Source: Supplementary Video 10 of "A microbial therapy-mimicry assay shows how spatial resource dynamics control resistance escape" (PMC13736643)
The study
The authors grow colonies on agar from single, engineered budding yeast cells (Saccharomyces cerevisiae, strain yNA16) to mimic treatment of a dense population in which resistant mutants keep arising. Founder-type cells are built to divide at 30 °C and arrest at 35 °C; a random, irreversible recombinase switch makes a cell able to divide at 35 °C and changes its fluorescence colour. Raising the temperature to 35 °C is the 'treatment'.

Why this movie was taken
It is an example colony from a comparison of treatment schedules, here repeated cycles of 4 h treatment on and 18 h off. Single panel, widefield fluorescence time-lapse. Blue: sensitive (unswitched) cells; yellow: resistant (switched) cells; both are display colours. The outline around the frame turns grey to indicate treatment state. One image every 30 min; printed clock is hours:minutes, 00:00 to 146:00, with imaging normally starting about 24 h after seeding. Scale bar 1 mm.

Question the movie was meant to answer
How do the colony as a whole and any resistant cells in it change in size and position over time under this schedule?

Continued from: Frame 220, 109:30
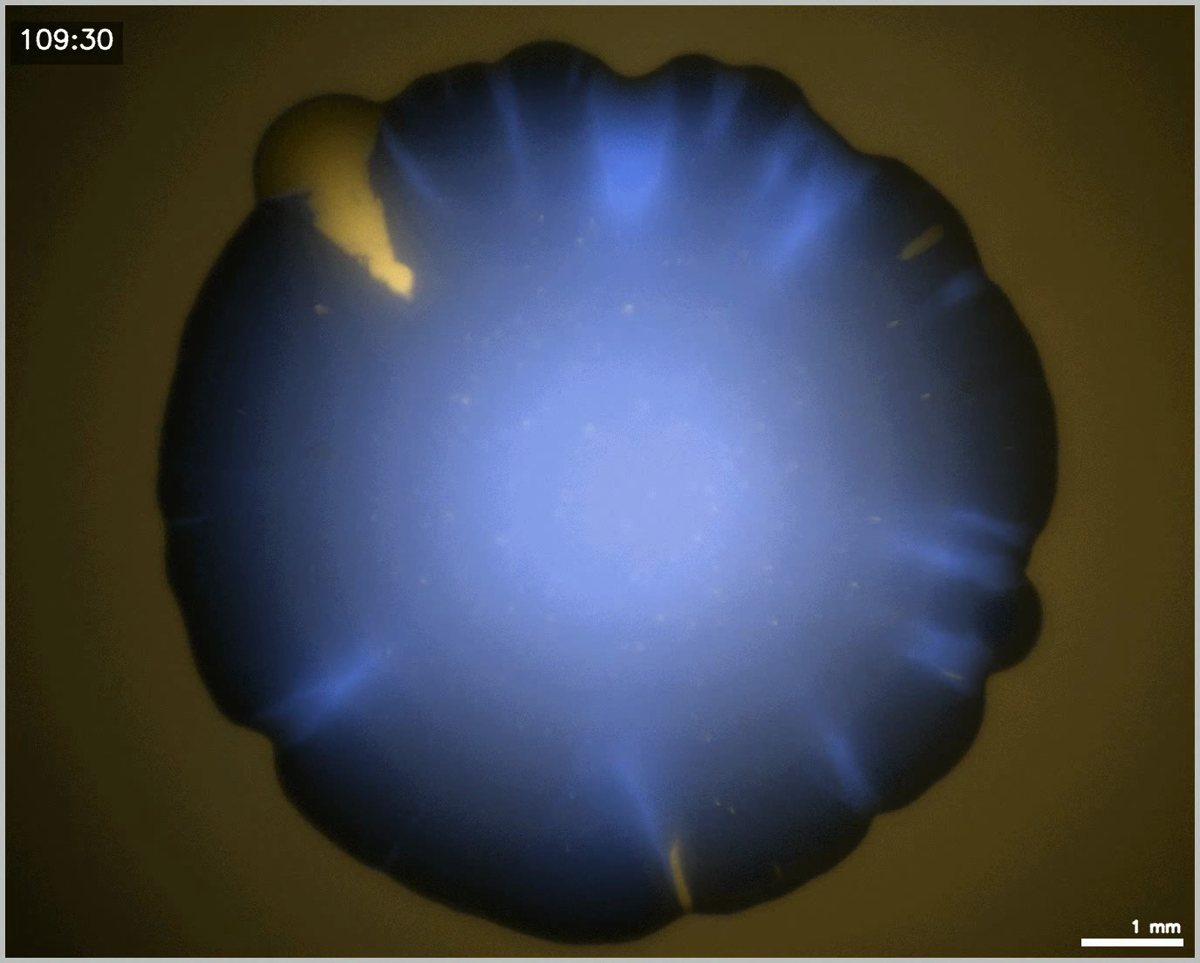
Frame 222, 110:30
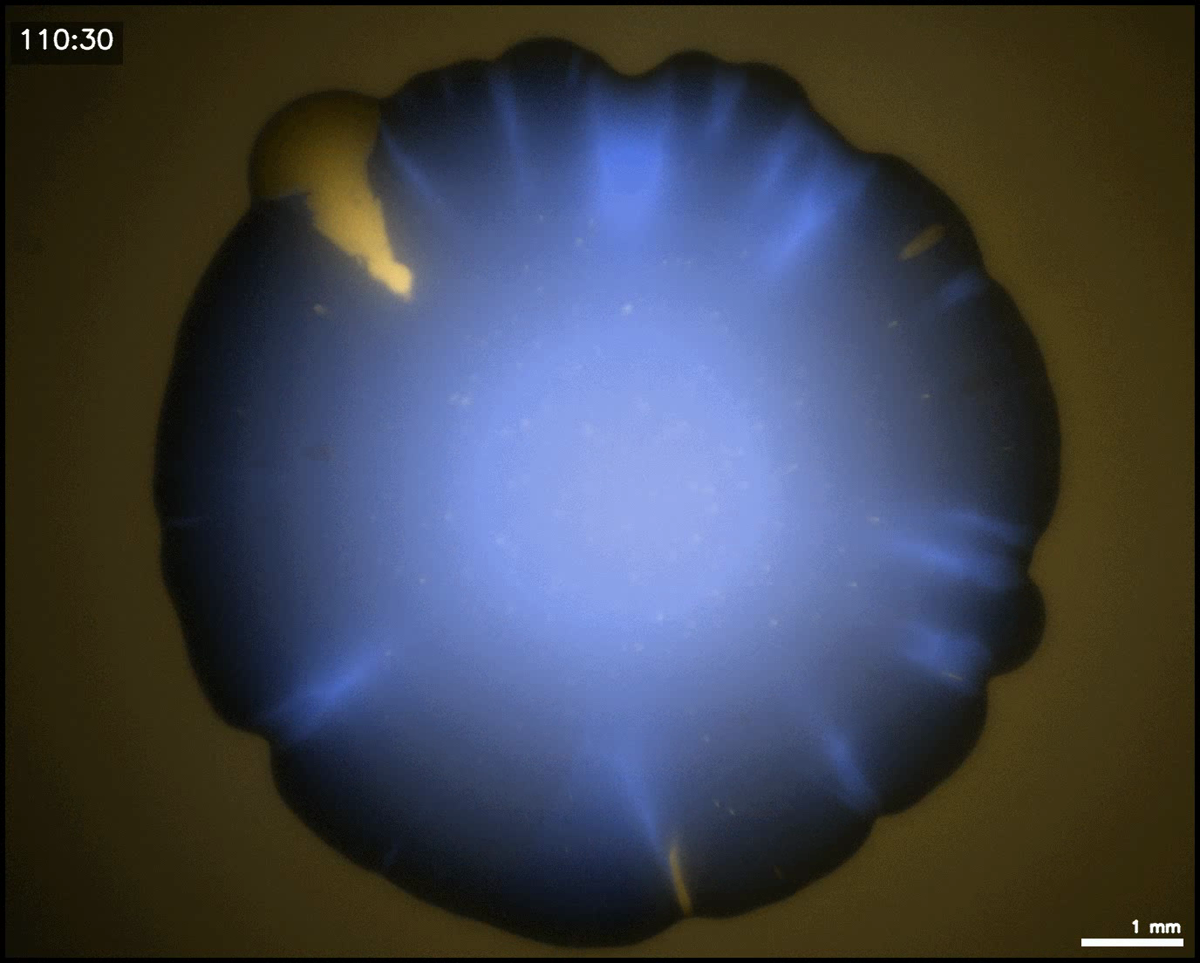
The sensitive front has divided through the whole fifth pulse. With 30 °C just restored, the rim advanced about 0.04 mm in this hour, bringing the colony to nearly 8.9 mm across. Edge cells have again outlasted 4 h of warmth without visible slowing. If earlier cycles repeat, their arrest will show only in the coming permissive hours, when resistant cells at the edge can gain ground.

For now the upper-left resistant lobe moves out by only about 0.04–0.05 mm, close to the average rim, with its bright rear fixed. The lower resistant clone remains a sliver in its notch. The upper-right clone does not extend, so a widening strip of sensitive cells separates it from the edge and probably from the best nutrient supply. The right-flank knob keeps pace, with the sensitive reporter rising behind its dim edge.

The broader central glow follows brief condensation at 110:00 and is diffuse, so it does not indicate spreading switched cells.

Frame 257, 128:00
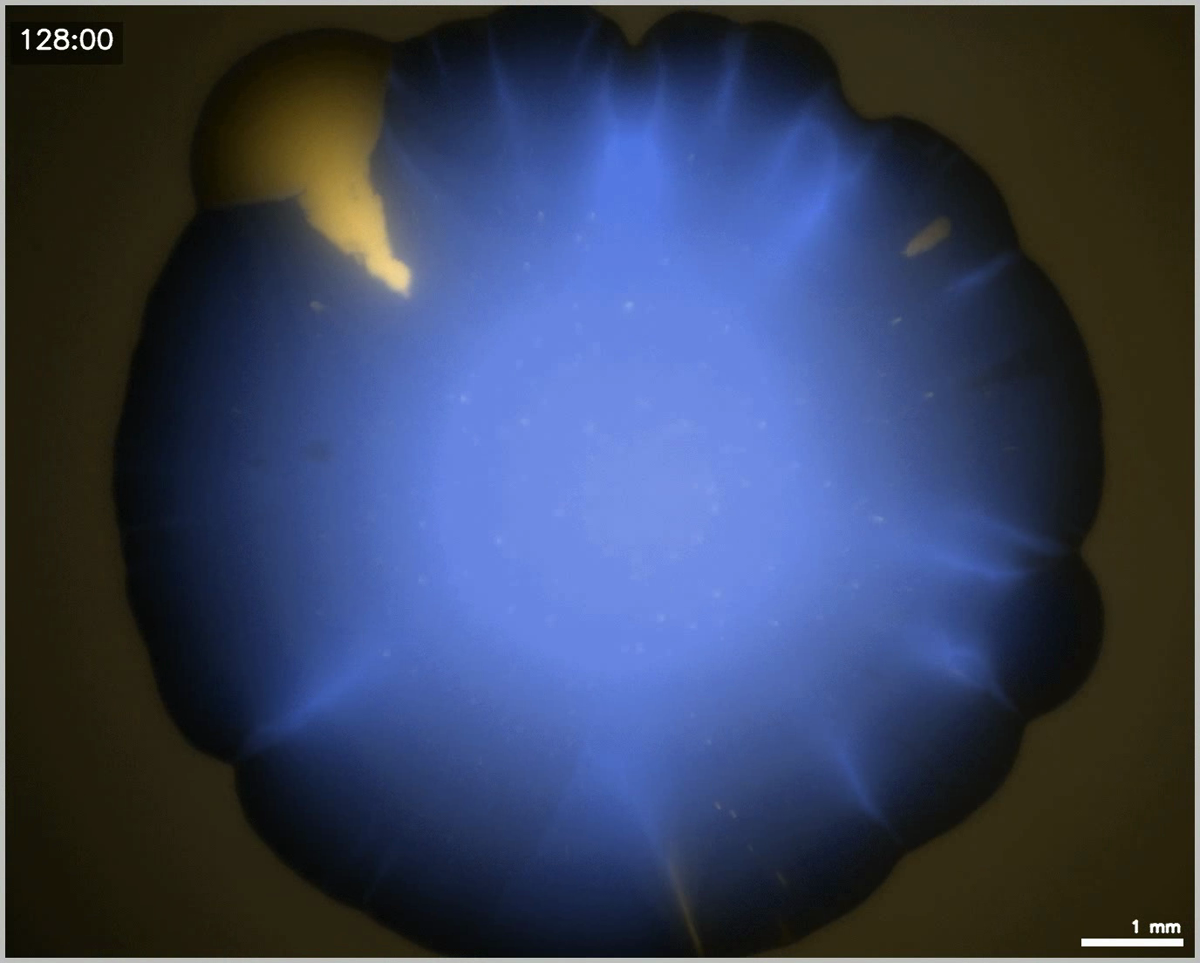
The sensitive front has paid the delayed cost of the fifth pulse, similar in depth to earlier ones, while the upper-left resistant clone grew through the lag. The average radial advance fell from nearly 0.04 to about 0.02 mm per hour between 114:00 and 123:00, then recovered to about 0.03, bringing the colony to 9.7 mm across. The resistant lobe expanded steadily, its tip gaining about 0.63 mm against 0.43 for the rim, and its span between flanking notches grew from about 1.6 to 2.5 mm. Its curved free edge lets it spread sideways past slower neighbours, so its advantage compounds.

The right-flank knob also outgrew its neighbours, broadening from about 1.0 to 1.8 mm. As it thickens, its own interior shows the sensitive reporter and no switched reporter, so it is a sensitive lineage that recovers faster or arrests less.

Bright sensitive lineages taper into deepening notches, probably squeezed out by faster neighbours. The upper-right resistant clone stays stranded, the thin lower-right one disappears under bright sensitive signal, and the lower remains a dimming sliver. Beside that sliver a new small resistant clone appeared at the lower rim around 122:00 and is fanning out. The sixth pulse has just begun.

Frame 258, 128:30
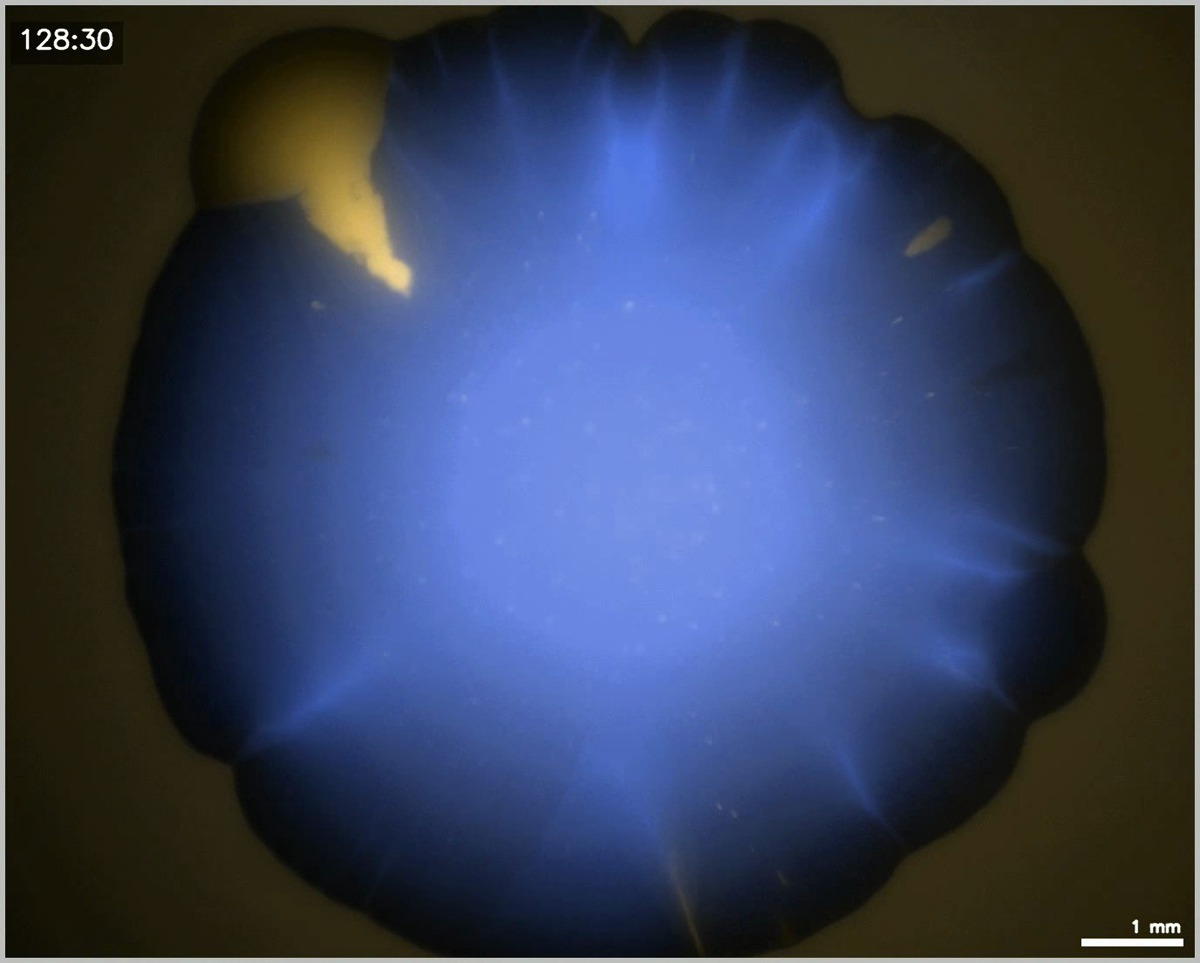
The sensitive front shows no arrest in the first half hour to hour of the sixth pulse. The rim moves out by only about 0.02 mm, barely measurable but compatible with its recent pace of about 0.03 mm per hour. Half an hour is probably less than one division on agar, and edge cells should still carry division function made at 30 °C, so no response is expected yet.

The upper-left resistant lobe and the right-flank knob advance by a similar amount, too little to reveal any difference in growth. The lobe's bright rear, the stranded upper-right clone and the lower sliver all stay in place, as expected for cells behind the growing edge.

The pale patch at the colony centre becomes more diffuse and the interior points soften, much as at the start of the fifth pulse. This is more likely an optical effect of warming than a change in the cells, and no switched clone is spreading there.

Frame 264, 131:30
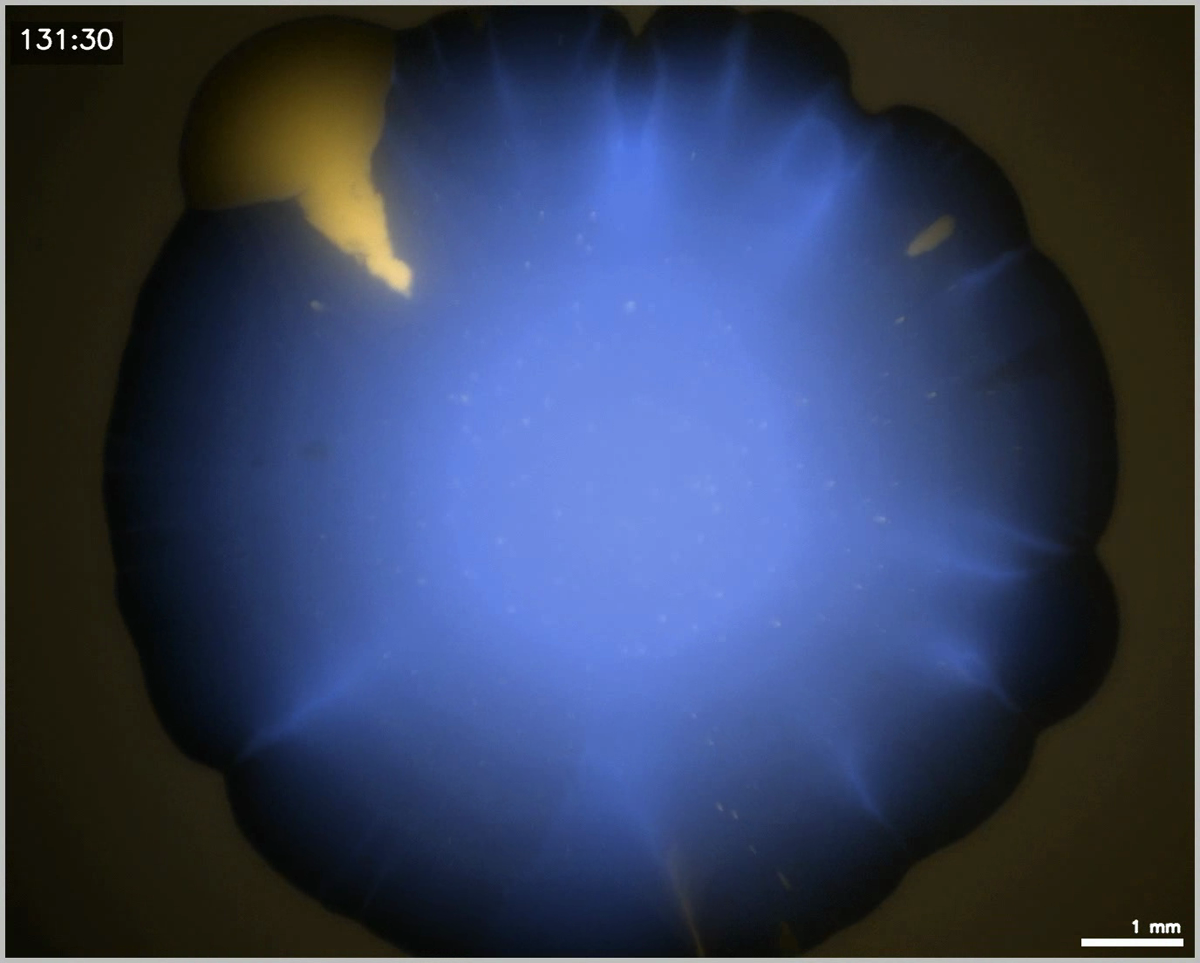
The sensitive front is still dividing about three and a half hours into the sixth pulse. The rim advanced roughly 0.03–0.04 mm per hour without visible slowing, widening the colony from 9.7 to 9.9 mm. As in every earlier pulse, edge cells probably keep cycling on division function made at 30 °C.

With its neighbours still growing, the upper-left resistant lobe gains nothing clear on them. Its free edge moves out about 0.13 mm against 0.10–0.15 for different parts of the sensitive rim, while its side boundaries inside the colony stay fixed and lengthen only at the edge. The right-flank knob, a sensitive lineage by its reporter, advances about 0.15 mm.

The notches ahead of bright sensitive lineages move outward nearly as fast as the rim, so any growth deficit there is too small to see over three hours. The upper-right resistant clone does not extend and falls further behind. The lower sliver's tip has probably left the field with the rim, so its progress can no longer be judged. The small clone beside it still reaches the rim and widens as a fan, the only other resistant clone in view with access to the edge.

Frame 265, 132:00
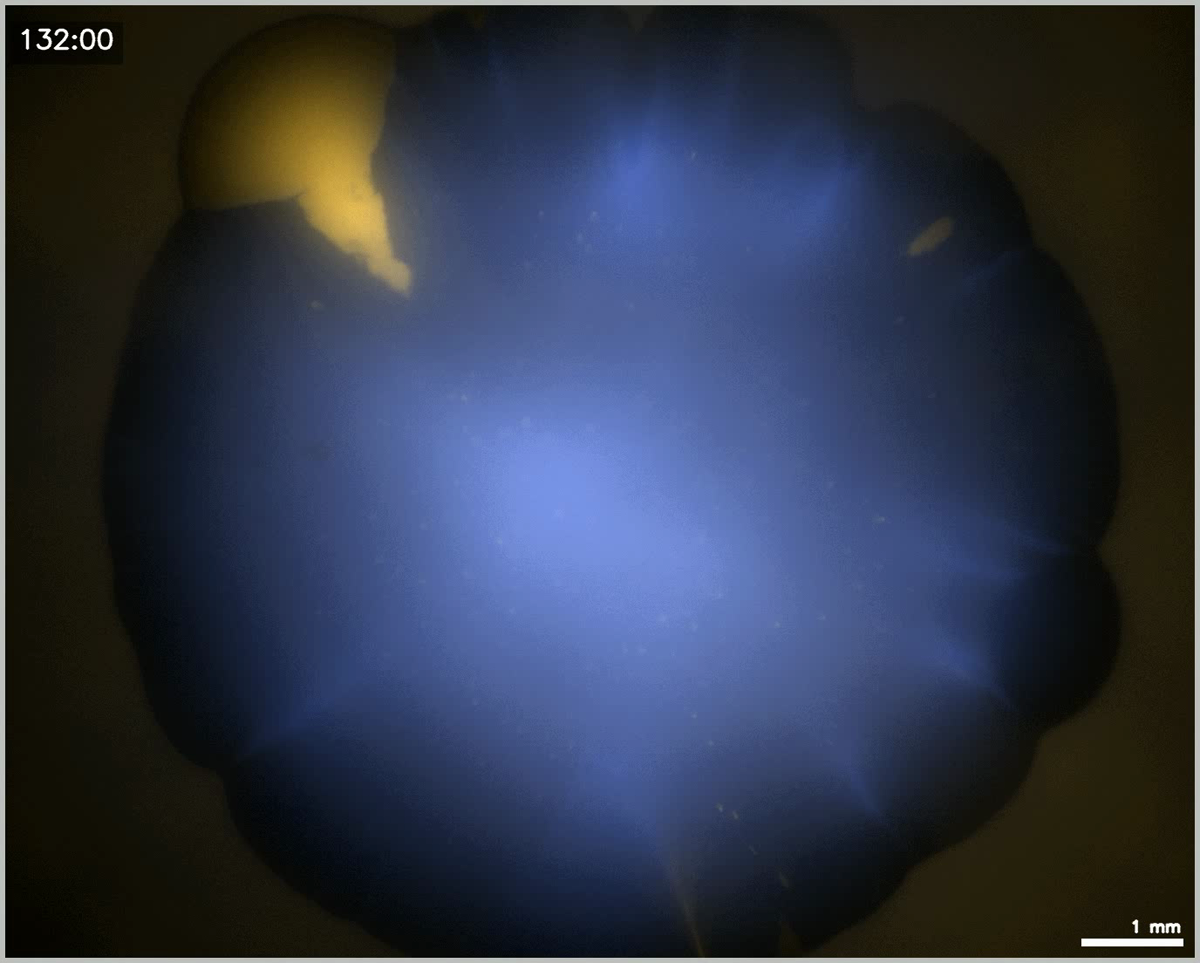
The sensitive front has still not arrested at the very end of the sixth pulse: the outline remains grey, and the rim moves out by about 0.02 mm in this half hour. That is barely measurable, but it fits the recent 0.03–0.04 mm per hour, with edge cells probably still dividing on function made at 30 °C.

The upper-left resistant lobe and the right-flank knob move by a similar amount, so neither shows a new advantage. The lobe's side boundaries and the stranded upper-right clone stay in place.

The sensitive cells have almost certainly not lost their reporter, although its signal falls across much of the interior and leaves an off-centre bright patch. The loss crosses lineage boundaries and blurs the interior points, as condensation would, and similar disturbances came near the end of earlier pulses. Half an hour is also too short for stable fluorophore to be diluted by division, so interior brightness here says nothing about either population.

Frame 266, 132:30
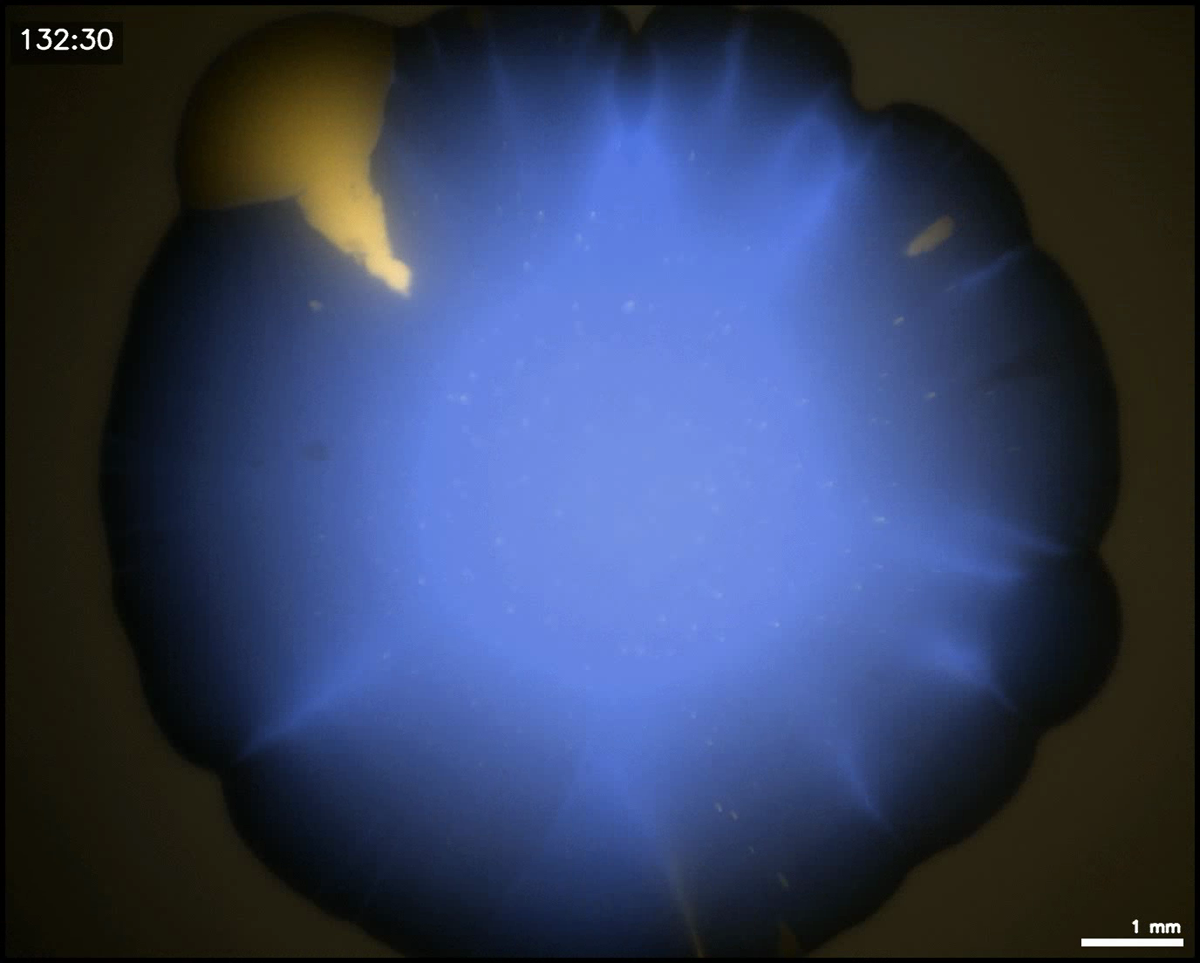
The sensitive front has now divided through the whole sixth pulse. The outline has lost its grey, so 30 °C has just returned, with the colony almost 10 mm across. The rim moved out by at most 0.02 mm, barely measurable over half an hour and showing no arrest. Any arrest should come in the permissive hours ahead, as edge cells run out of division function before rebuilding it.

The upper-left resistant lobe advances by a similarly small amount and gains nothing visible on its neighbours, while the upper-right resistant clone stays stranded behind the edge.

The sensitive reporter is back across the interior, with the same bright lineages tapering into the same notches. Recovery this fast confirms that the earlier loss was optical, probably condensation, since cells could not lose and remake that much fluorophore in an hour. The interior points are sharp again in their old places, so none marks a switched clone that spread during treatment.

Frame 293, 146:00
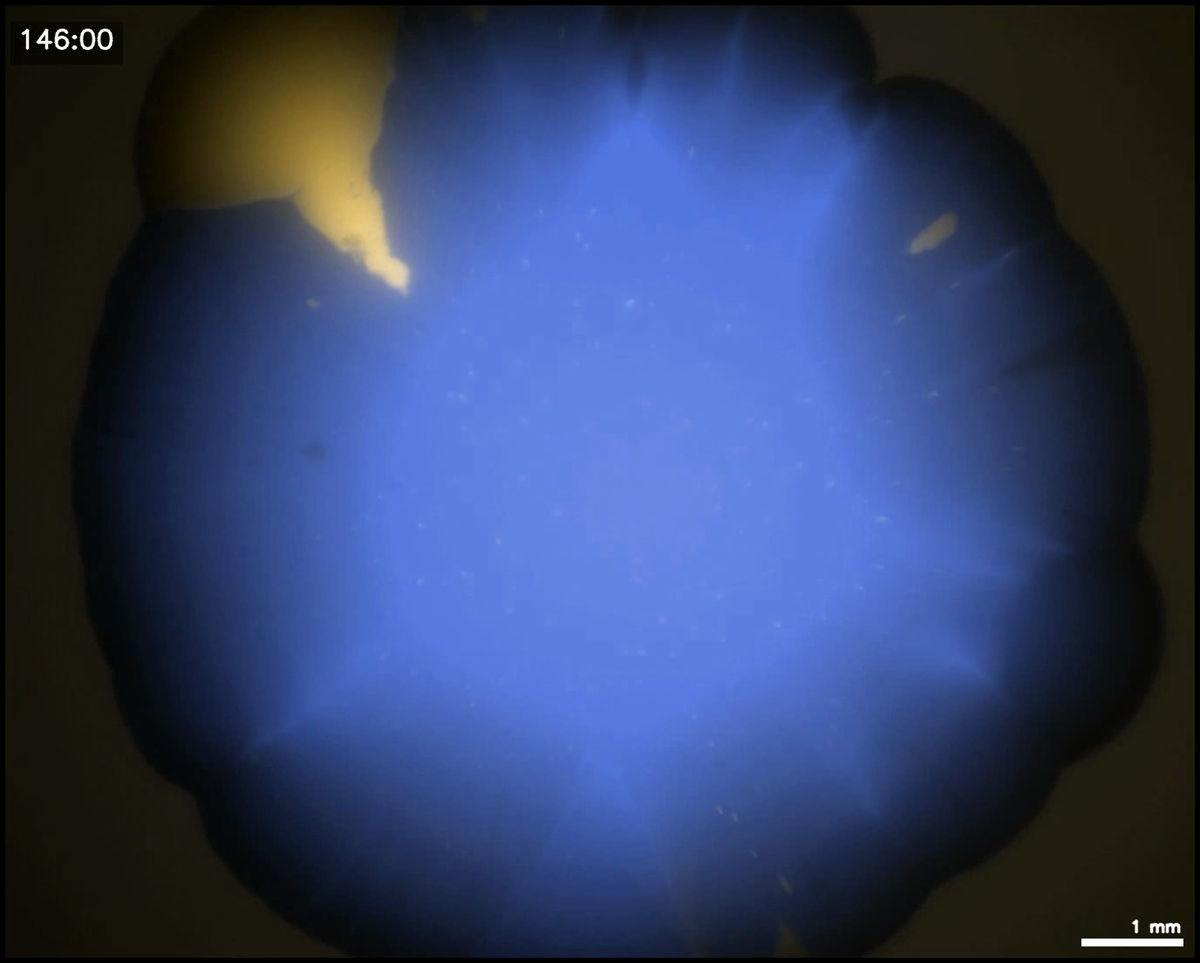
The sensitive front has slowed again after the sixth pulse without visibly stopping. Its rim advances fairly steadily at about 0.02 mm per hour, down from 0.03–0.04 during the pulse, taking the colony from 10.0 to nearly 10.6 mm across. No rebound appears before the movie ends, so delayed arrest and nutrient depletion in this large, old colony cannot be separated.

The upper-left resistant lobe keeps growing through the lag: its left flank advances about 0.4 mm against 0.28–0.33 for the sensitive rim. Its boundary with the sensitive cells beside it stays fixed, so it widens only at its free edge, and its tip has left the field. The right-flank knob also gains about 0.4 mm, with the sensitive reporter now plain across its interior.

Several bright sensitive lineages now end behind the rim as dimmer neighbours grow past them, supporting squeezing out. The upper-right resistant clone remains stranded. The late clone at the lower rim goes on widening until its edge leaves view, so its fate is unknown.

By the end, sensitive cells still hold most of the edge. Brief pulses let one well-placed resistant clone escape clearly, while most others were trapped.

